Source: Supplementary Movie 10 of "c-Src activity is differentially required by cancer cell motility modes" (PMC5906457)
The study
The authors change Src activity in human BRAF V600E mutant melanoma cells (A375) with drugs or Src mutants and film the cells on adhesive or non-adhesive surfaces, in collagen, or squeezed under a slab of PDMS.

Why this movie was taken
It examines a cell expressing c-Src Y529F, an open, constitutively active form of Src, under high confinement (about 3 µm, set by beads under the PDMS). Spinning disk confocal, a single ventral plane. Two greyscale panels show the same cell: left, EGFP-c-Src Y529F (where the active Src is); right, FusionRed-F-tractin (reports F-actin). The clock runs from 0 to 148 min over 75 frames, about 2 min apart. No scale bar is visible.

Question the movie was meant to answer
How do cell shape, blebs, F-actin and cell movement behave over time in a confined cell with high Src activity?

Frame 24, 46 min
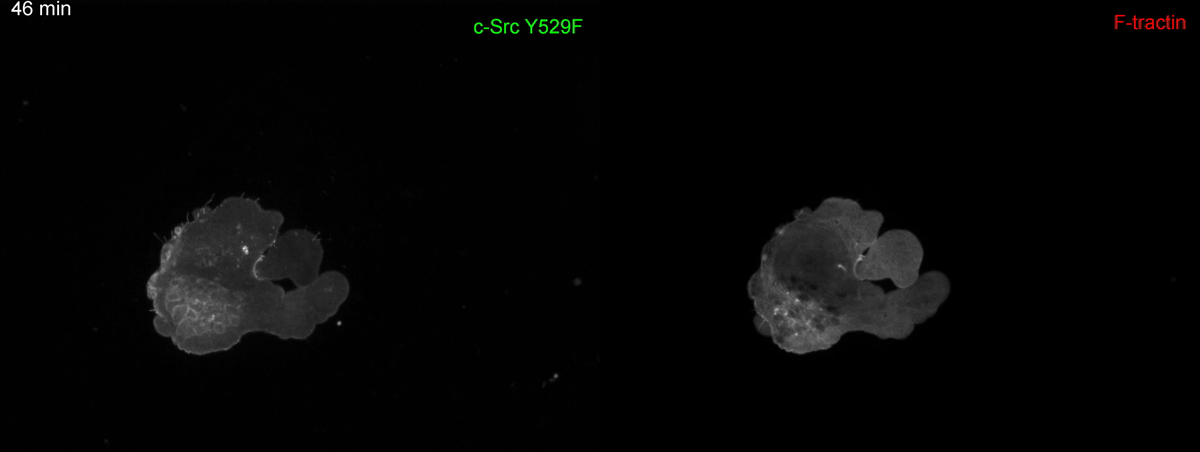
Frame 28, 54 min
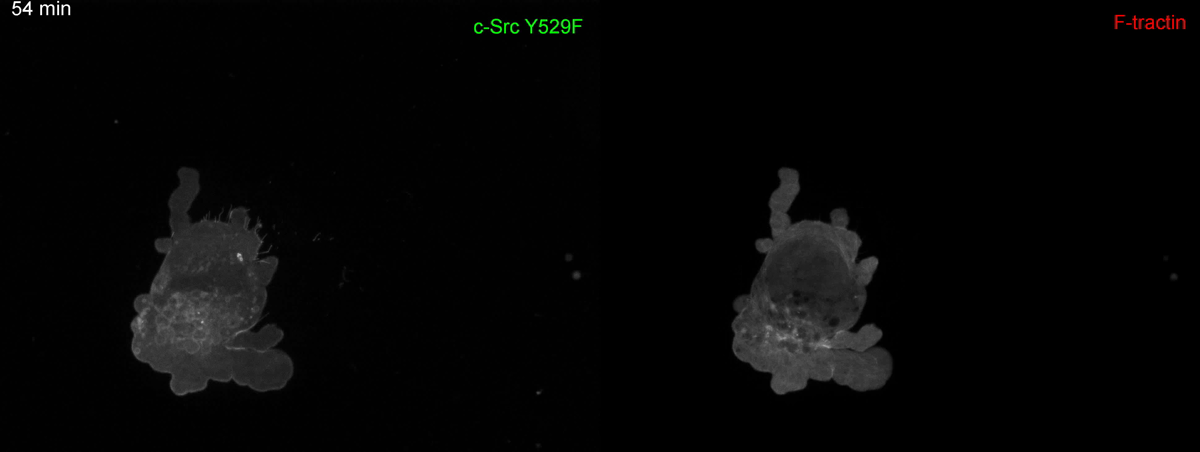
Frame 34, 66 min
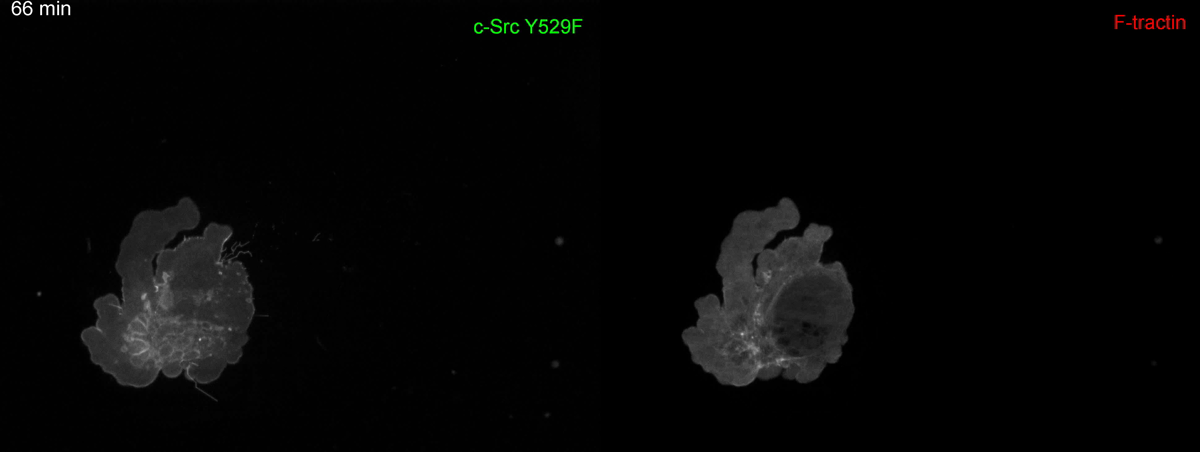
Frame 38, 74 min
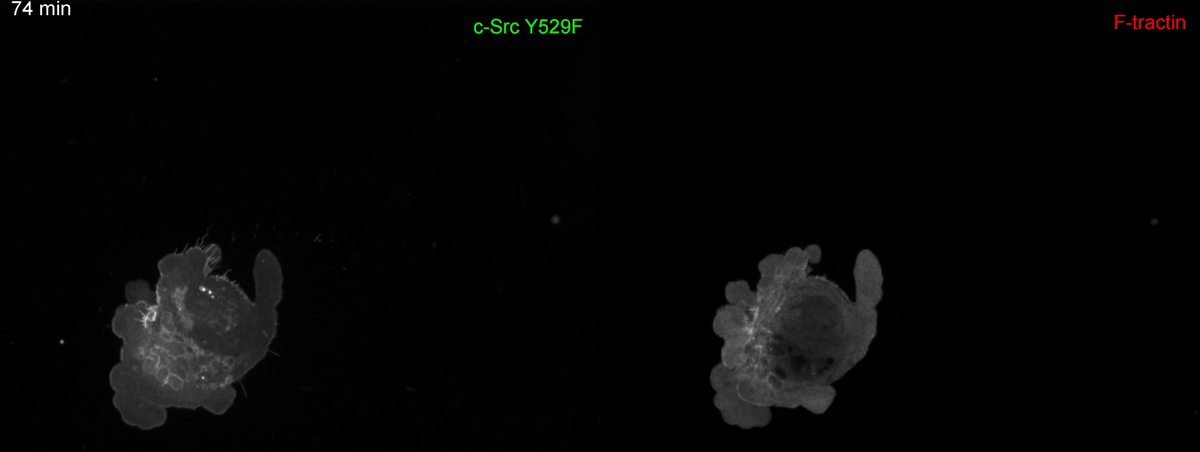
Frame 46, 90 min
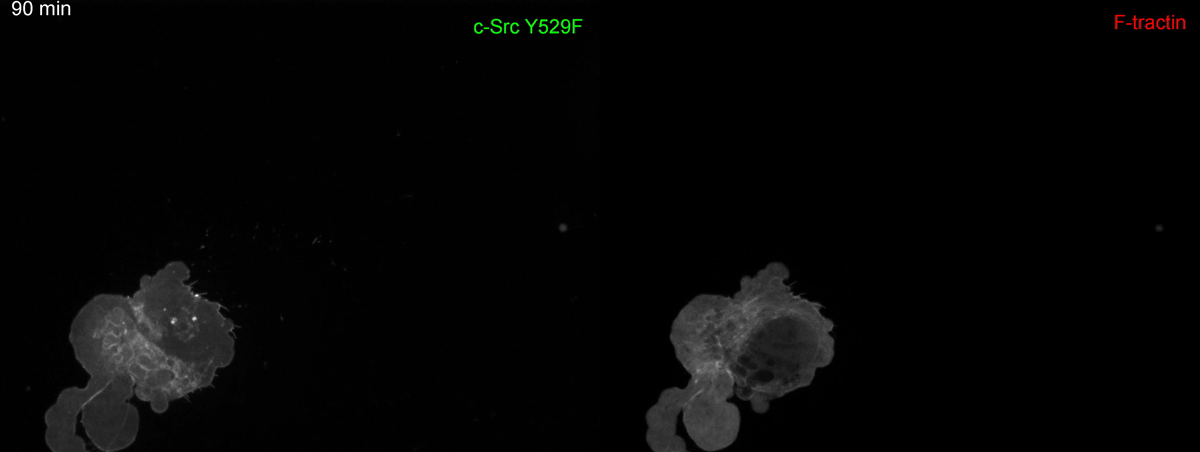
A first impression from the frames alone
Active-Src compartments coarsen from a fine honeycomb into large F-tractin-dark vacuole-like pockets. Seen: at about 38 min the part of the nuclear shadow nearest the actin puncta holds many small F-tractin-dark dots. By 74-90 min there are fewer, larger pockets, and large ones persist to 148 min. Over the same time the Src pattern changes from mottled, to honeycomb, to wide loops. Inference: vacuoles grow or fuse and carry constitutively active Src on their membrane. Known: active Src can stimulate macropinocytosis and traffics on endosomes, so candidates include macropinosomes, swollen late endosomes or a methuosis-like process, driven by Src or by compression. The background does not mention vacuolation. If it is Src-dependent, it could sequester kinase and membrane needed for a stable bleb.

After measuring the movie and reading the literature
Pockets beside the nucleus swell, edged by Src
In one squeezed melanoma cell making an always-on form of Src (1 of 1 such cell followed over time), rounded pockets beside the nucleus grow from under 1 to about 3-4 micrometres and become edged by Src; they are most likely swollen vacuoles, but what they are and what causes them was not tested.

What is missing comes first. Pocket identity needs a fluid tracer, organelle markers, a nuclear dye and z-stacks; a role for Src needs matched control movies. None exists here. Growth was followed in one cell and repeats in 0 of 4 independent movies, none of them a matched test.

In that cell, flattened under PDMS and carrying always-on Src, rounded pockets form beside the nucleus. By 38 min a row of small F-tractin-dark dots sits at the edge of the nuclear shadow; by 74-90 min there are pockets several micrometres wide, and large ones remain at the end. In consecutive frames, small pockets become a large round one with a Src outline. The largest pocket averages 9 px2 at frames 13-19, 116 at 34-40 and 284 at 55-61, then falls to about 140-160; on an inferred scale, about 0.75 um, 4.4 um at the peak and 3 um at the end.

Several measurements go against the first reader's wording. One segmentation has no size trend (rho=0.13). Pocket number shows no fall across the movie; two methods dip after a mid-movie peak and one does not. Src-mesh granulometry moved the opposite way. One rim measure shows Src lower inside in 90-96% of pockets from frame 31; another shows only 66% overall and no outline before frame 33. Fusion was not resolved. 'Enlarge' is supported; 'coarsen', 'fewer' and 'merge' are not.

The best reading is swollen endocytic vacuoles, at about 55%. The authors show that Y529F activates Rac and that Src lies on endomembranes, and activated Rac1 alone can mimic Ras-type vacuolation. That chain is inferred. A change of optical plane, other dilated organelles, or stress from imaging remain possible, although filopodia stay sharp.

An unconfined Y529F cell has one static Src-edged compartment. Wild-type and kinase-dead confined cells show no pocket field, but in central planes with poorer or different markers. Still images of other confined Y529F cells show none obvious, which weighs against a general effect. The S7-captioned file is Movie S10, whose legend names no CK-666.

The paper mentions endomembrane Src but not swelling, and its still of this cell appears to come from about 20 min, before the large pockets. Rac- and Ras-driven vacuolation is documented, so only the instance is new. Any effect on leader blebs is speculation.

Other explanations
Alternatives, with the 55% above adding to 100%:
1. Dilation of another organelle (ER, Golgi) or lipid droplets, 15%: Src on endomembranes is compatible; no marker to decide.
2. Plane effect, 15% as main cause of the apparent growth: existing vacuoles enter the ventral section as the cell flattens or settles. For: single plane, shrinking nuclear shadow, size halving after the peak. Against: graded growth over consecutive frames, sharp filopodia.
3. Ventral folds or clefts open to medium, 8%: clefts do contaminate segmentation, but the chosen pockets are enclosed, round and persistent.
4. Nucleoli or nuclear herniation, 4%: Src network surrounds the pockets at the shadow's edge; no nuclear dye, not excluded.
5. Other, 3%.
Trigger is a separate question: phototoxic, transfection or compression stress could produce endocytic vacuoles without any Src effect (about 30%, given vacuoles). A confined WT cell followed to 298 min shows no obvious pockets, but in noisier central-plane data.

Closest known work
Nearest opened: PMC4329815 (passages), review of vacuolation from disturbed macropinocytosis: Ras G12V through Rac1, or activated Rac1 alone, gives large endosomal vacuoles; enlargement through fusion is reported for the compound MIPP; recycling is defective. Same: large clear vacuoles under an oncogene that activates Rac. Differs: glioma, days, unconfined; passages read do not name Src as driver. LEFT AS NEW: only the instance, Src Y529F-edged pockets enlarging within 2.5 h in one confined A375 cell.
PMC5906457 (source, opened): Y529F activates Rac, Src on endomembranes; pocket growth not described.
Abstracts only, not opened: PMC11542918 (giant vacuole by a macropinocytosis-like process in detached cells with disrupted actin); PMC5346761 (CD99 methuosis through IGF-1R/RAS/Rac1); PMC3118192 (MIPP methuosis).
From memory only, a lead not a test: reports that v-Src induces constitutive macropinocytosis and that Src-family kinases act in macropinosome formation; three searches did not retrieve them.

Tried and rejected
Local-median segmentation: rose with time (largest rho=0.66) but counted clefts and missed large pockets; not relied on. Black top-hat segmentation: counted gaps between bright puncta early and limited large pockets; largest-pocket trend absent (rho=0.13); reported as contrary. Src granulometry: opposite to the claim. Src inside/ring in a check: weaker than in a check, both reported. Ring ratio in a check takes a maximum over five shells and is biased upward; not used. Ring contrast in a check failed from a coding error. A check returned nothing. The five-movie allowance was spent, one on a duplicate; a sandbox folder (other9) held another movie that I did not open through the tool, and I did not read its frames, so Movie S12, the best second confined Y529F cell, remains untested.

